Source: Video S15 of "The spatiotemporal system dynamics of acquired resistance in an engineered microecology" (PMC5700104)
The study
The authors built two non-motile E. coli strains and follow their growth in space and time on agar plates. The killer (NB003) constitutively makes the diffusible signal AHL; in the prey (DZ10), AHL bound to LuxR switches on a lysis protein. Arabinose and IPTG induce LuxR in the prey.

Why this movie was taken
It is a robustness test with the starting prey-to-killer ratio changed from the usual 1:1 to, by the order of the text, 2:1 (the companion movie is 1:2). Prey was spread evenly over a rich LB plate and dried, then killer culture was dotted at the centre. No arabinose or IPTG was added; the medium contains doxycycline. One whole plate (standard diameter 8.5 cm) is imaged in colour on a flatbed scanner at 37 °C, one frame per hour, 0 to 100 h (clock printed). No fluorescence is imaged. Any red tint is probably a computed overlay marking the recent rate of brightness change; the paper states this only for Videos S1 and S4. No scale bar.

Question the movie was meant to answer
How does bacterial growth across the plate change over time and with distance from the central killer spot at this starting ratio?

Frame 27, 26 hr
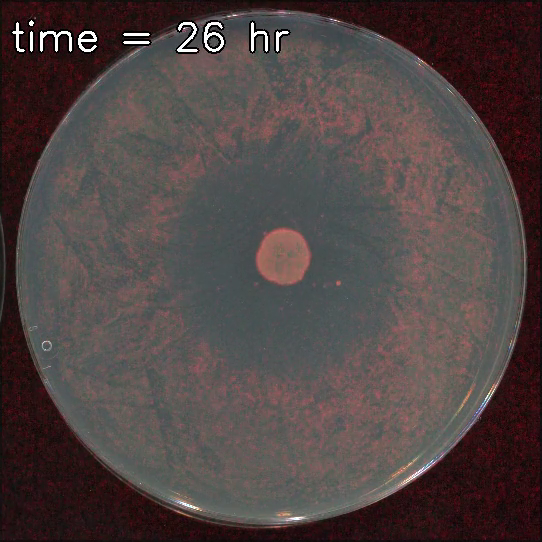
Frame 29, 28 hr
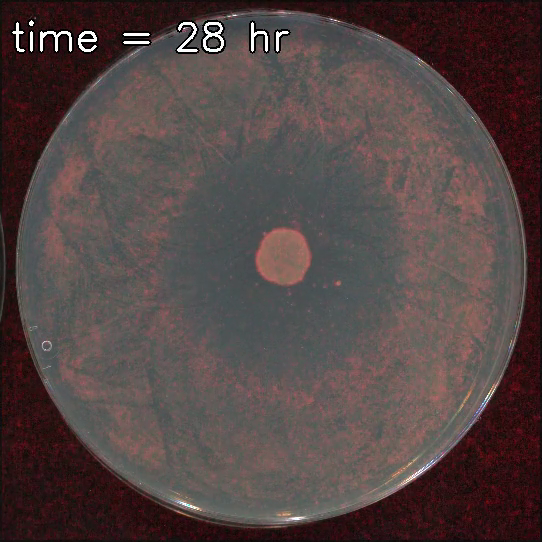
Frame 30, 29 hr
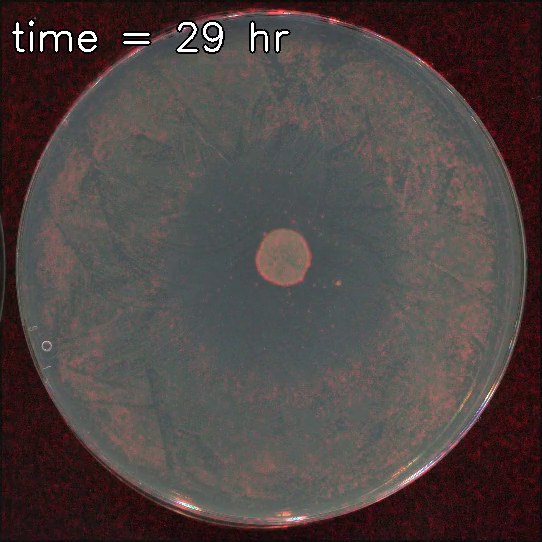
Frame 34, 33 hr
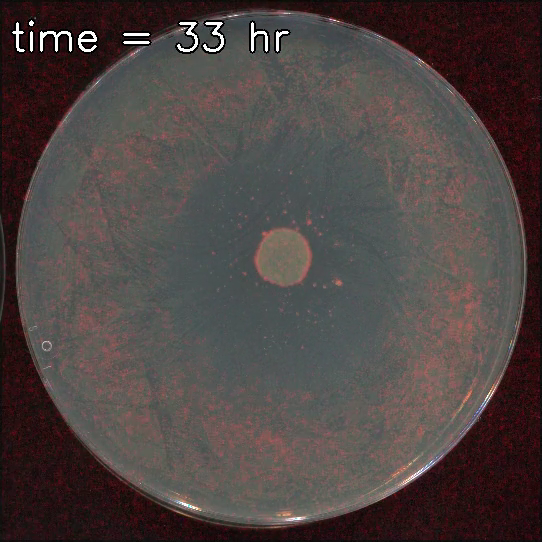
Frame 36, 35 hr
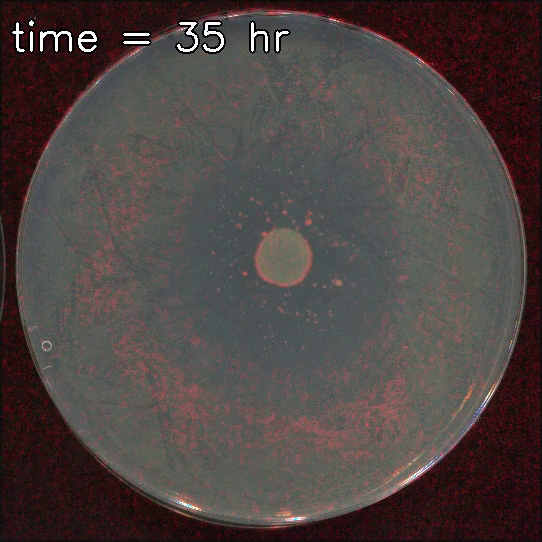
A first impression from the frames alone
Survivor colonies appear in an outward sequence, earliest where inhibition was earliest and should be strongest. Frames: specks start beside the killer by 26–29 h, stay mainly in the inner halo through 37 h, then fill the halo to its edge by 40–42 h. Colonies near the killer end somewhat larger and brighter. Inference: early killing or arrest near the killer may spare food and remove competitors, so rare resistant prey grow sooner there. Outward-spreading relief of inhibition, or a substance from the killer that aids growth, would give the same order. Simple AHL dose alone would predict the latest recovery nearest the source.

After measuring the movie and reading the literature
Survivor colonies tend to emerge earlier beside killer
Around a spot of killer bacteria on four plates, surviving colonies tended to become visible earlier near the killer than at the edge of the suppressed zone, by one to six hours in the median, although early and late colonies were mixed at every distance.

The cause of this pattern is untested: food, AHL and colony genotype cannot be read from these movies, and the one pixel test of the proposed mechanism did not support it. The pattern itself is real.

Prey are suppressed around a central killer, and survivors later form colonies there. If dose alone mattered, the most exposed should recover last. In Video S15, 20 of 53 colonies in the inner third of the halo had reached half height by 35 h, against 12 of 107 in the outer third. Half-height time rises with distance (rho 0.28, n=236, 0.27 h/mm) in 7 of 8 sectors. The effect is modest: the medians differ by one hour, and most inner colonies are also late. Final colony density is similar across the halo. Colonies were timed in green and blue, since the red tint is an unsigned rate-of-change overlay.

The same order occurs in S14 (rho 0.45), S13 (0.24) and S16 (0.49), so in 4 of 4 inducer-free plates with a wide halo. Synthetic colonies placed at random, with or without masking by the lawn, showed no comparable delay, so detection does not create it. Larger inner colonies are weak in S15 and S16 and absent in S13 and S14.

Rise time is not longer far from the killer; in S13 and S16 it is marginally shorter. This favours an earlier start over the paper's guess that growth rate follows proximity.

Competitive release is the likeliest cause: prey stop earlier and leave a thinner lawn near the killer. But at fixed distance neither local arrest time nor lawn density predicts onset in the expected direction. Earlier selection by AHL, or relief spreading from the killer, fits as well. The killer-free AHL plate was inconclusive, and with inducers colonies arise without killer or AHL (Fig. S1).

The late filling of the halo follows dimming of the surrounding lawn in S15 and S14. Lysis might feed it, and a related circuit lyses at high density without AHL (PMC2912849), but this is timing in two movies only.

The source paper is the nearest known work. Fig. S2 already shows colonies beside the killer by 40-45 h and lawn colonies by 75-100 h. No figure shows S15 or plots onset within the halo. What is left as new is the per-colony order on four plates with a detection control. I regard it as a modest new case of a known kind. Seeding marked resistant cells at set distances, with and without sensitive prey, would test the cause.

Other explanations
1. Detection or masking by the lawn, 3%: tested and not supported; synthetic colonies show no outward delay comparable to that observed in any of four movies (largest positive error slope 0.012 h/mm against 0.24-0.78-scale observed slopes of 0.27, 0.47, 0.33, 0.78). The masking model is simple, so a small share remains possible.
2. Outward-spreading relief or a growth-aiding substance from the killer, 15%: same order. Against: no faster rise near the killer; in S13 the nearest ring ends with fewest colonies. The killer-free control S2 has other inducers and almost no central colonies, so it cannot decide.
3. Earlier AHL-driven selection near the source, without any role for food, 20%: not separable.
4. Lysis-fed pulse, for the late fill only, about 35% as contributor: in S15 lawn dimming at about 30-36 h precedes halo brightening at 36-44 h; in S14 about 33-38 then 42-48 h. Two movies, timing only. Related P_luxI-E lysis without AHL: PMC2912849. It cannot explain the early inner colonies.
5. Killer satellites, 5%: non-motile strain, colonies up to 18 mm away; untyped here.
6. Other or a mixture, 12%, including pre-existing mutants and the seeding pattern.
Pure AHL dose delaying sensitive survivors nearest the source predicts the reverse order; 4 of 4 movies go against it.

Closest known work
Nearest: PMC5700104 (source, opened). Same colonies and the proximity idea, with near-first order visible in Fig. S2. New here: per-colony onset against distance in four plates, with a detection control, and no faster rise near the killer, where the paper guessed growth rate.
PMC8385247 (opened, passages): competitive release of resistant E. coli by ampicillin in gut microcosms; same principle, no halo or distance.
PMC2912849 (opened, passages): P_luxI-E lysis by density-dependent plasmid amplification without AHL, nutrient release and regrowth in liquid; bears on lawn dimming.
PMC8417073 (opened, passages): sensitive cells alter establishment of resistant mutants on agar; uniform plates.
PMC11840249 (opened, search words for distance and timing not found): resistant inner colonies in disc zones.
PMC10679062 (abstract only): growth of such inner colonies.
Eight searches found no per-colony onset-versus-distance measurement; the search is limited.

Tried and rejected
Red overlay for timing: rejected, unsigned 5 h rate that also marks dimming. Inverted-contrast peaks as a false-positive estimate: rejected, dark surrounds of colonies produce them; replaced by outer-lawn counts. First low-threshold detector: 13 per cm2 in lawn against 18 in halo, so the order and counts rest on the strict set; the arrest and lawn-density correlations still come from the looser set. Local arrest time and lawn density at fixed distance: no support. S4 automated timing: not used. S2: rho 0.34 by absolute threshold but 0.09 (p=0.45) by half height, inconclusive. Larger inner colonies: size-distance rho -0.17 (S15), -0.30 (S16) but -0.06 (S14) and -0.01 (S13), so not general. Sectors against the order: 1 of 8 in S15 and 2 of 8 in S13. First script failed on a missing module.

